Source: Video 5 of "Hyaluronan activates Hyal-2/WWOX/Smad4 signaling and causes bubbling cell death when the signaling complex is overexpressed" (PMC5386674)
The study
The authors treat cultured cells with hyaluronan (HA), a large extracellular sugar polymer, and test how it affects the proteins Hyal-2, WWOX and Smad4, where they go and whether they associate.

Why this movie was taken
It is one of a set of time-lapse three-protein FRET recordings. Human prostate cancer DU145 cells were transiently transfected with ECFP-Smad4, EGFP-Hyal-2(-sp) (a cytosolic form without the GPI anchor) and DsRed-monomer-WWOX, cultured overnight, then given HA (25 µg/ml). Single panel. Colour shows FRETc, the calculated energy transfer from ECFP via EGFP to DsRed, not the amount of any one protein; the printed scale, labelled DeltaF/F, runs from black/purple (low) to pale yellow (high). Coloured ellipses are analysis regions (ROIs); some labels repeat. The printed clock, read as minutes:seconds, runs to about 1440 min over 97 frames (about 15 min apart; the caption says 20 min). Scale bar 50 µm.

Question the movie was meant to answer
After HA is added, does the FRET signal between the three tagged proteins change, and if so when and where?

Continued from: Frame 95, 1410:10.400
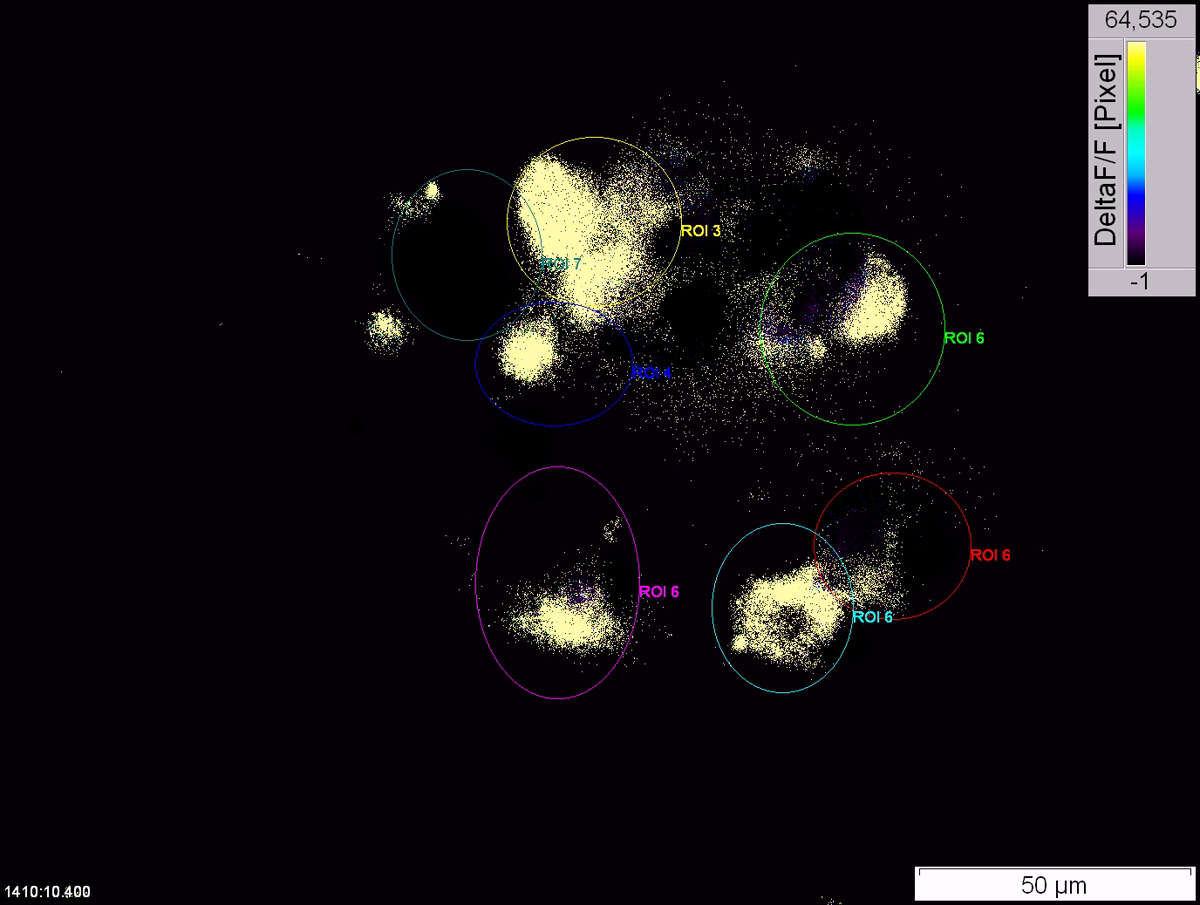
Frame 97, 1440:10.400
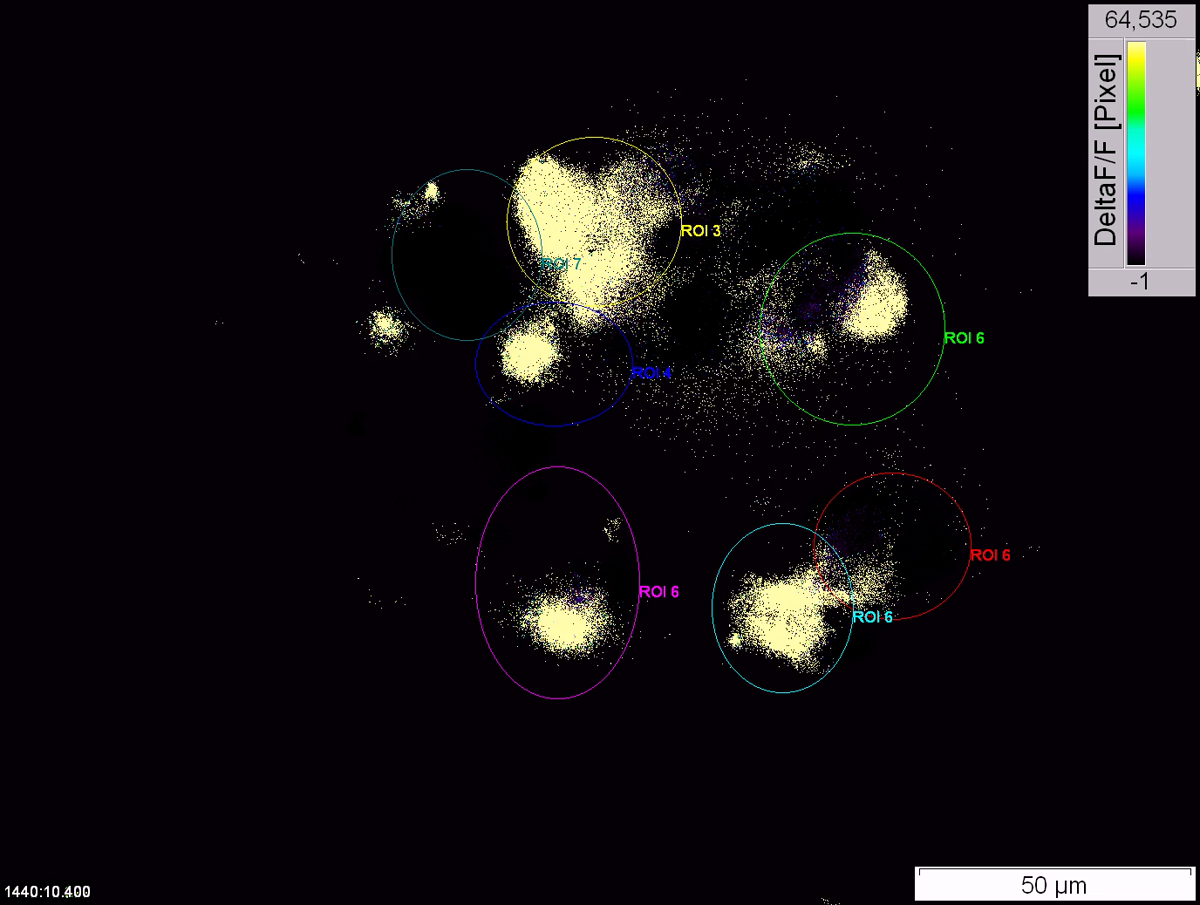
The lowest DU145 cell appears to be dying, and its ring closes as its body breaks apart. FRETc fills the dark centre by 1425 minutes and forms a lobed, nearly solid mass by 1440. In the companion bright-field view bright, refractile lobes erupt from the cell and gather into a round body at its flank by 1440, where FRETc withdraws. The remaining cytoplasm has probably collapsed into the space left behind, which explains the filling better than Smad4/Hyal-2/WWOX entering a nucleus. This resembles the bubbling death reported for this complex (PMC5864757), but a nuclear marker would be needed to say what was expelled. Signal strengthens facing the former partner, where the two residual bodies meet.

The late-arriving cell draws in its outer flanks, becoming rounder and about a quarter narrower, probably by contracting. The settled cells barely change.

Over 24 hours, some cells gain lasting FRETc, but motion, height, cell death and the starting baseline shape much of the picture. The movie allows association of the three proteins in cytoplasm or cell remnants; it does not establish that hyaluronan caused it.

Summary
Hyal-2, WWOX and Smad4 are proposed to form a complex that carries a hyaluronan signal toward the nucleus. Because this Hyal-2 lacks its membrane anchor, endogenous surface receptors would probably have to relay the signal. FRETc rises when the tags come within about 10 nm.

The DU145 cells sit near the scale floor through 30 minutes, apparently because those frames set the baseline; the companion bright-field recording already shows FRETc by 15 minutes. From 45 minutes signal saturates in patches. By 375 the crescent-bearing cells, the large upper cell and the compact patch have gained, and these persist to 1440, though the crescent shrinks to one thick pole. The late signal at 675 comes from floating cells swinging in; it nearly fades at 1230 as a cell lifts out of focus and returns as it settles. Several cells die in the companion view: one beneath the leftmost empties by 615, the leftmost collapse by 840, the lowest cell's partner balloons by 1035, and the lowest cell erupts from 1410. FRETc marks these events mostly as fading, condensed remnants or reshaping.

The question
The movie answers this partly. FRETc changes after hyaluronan and is high in several cells at 375, 690, 870 and 1440 minutes, in patches without a shared time course. The 45-minute onset is not a reliable response time: cells carrying only the fluorescent tags also light up then, though over about a tenth of the area. Cells with dominant-negative WWOX gain too, mostly after about 700 minutes and over a much smaller area. That difference favours some association of the three proteins, but cell numbers and expression were not matched, and no cells were left without hyaluronan. The scale saturates and near-zero baselines exaggerate cell movement; the authors' legend for a sister video warns of false signals from floating dead cells. Continued tag expression could contribute. Nuclear delivery is not shown, and the dim area inside the crescent cannot test it, because it held starting signal.

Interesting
Several cells swell, balloon or erupt in the companion view. Earlier work links hyaluronan and overexpressed Smad4/Hyal-2/WWOX to bubbling death (PMC5864757), and this fits. I am fairly sure that these cells break down, much less that the complex causes it. Counting deaths with and without hyaluronan and each construct, with nuclear and membrane-integrity dyes, would test it.

The lowest cell's ring, clearest from 795 to 1050 minutes, surrounds a smooth oval that is probably its nucleus. Cytosolic Hyal-2 might hold WWOX and Smad4 outside. Confidence is moderate for the weak centre and low for the cause. A nuclear marker, acceptor photobleaching and nuclear-export block would test it.

The late-arriving cells' FRETc follows their height and position, as at 690 and 1230 minutes. I am fairly confident of this. Z-stacks, an inert cytosolic volume marker and tracking of floating cells would separate focus from association.

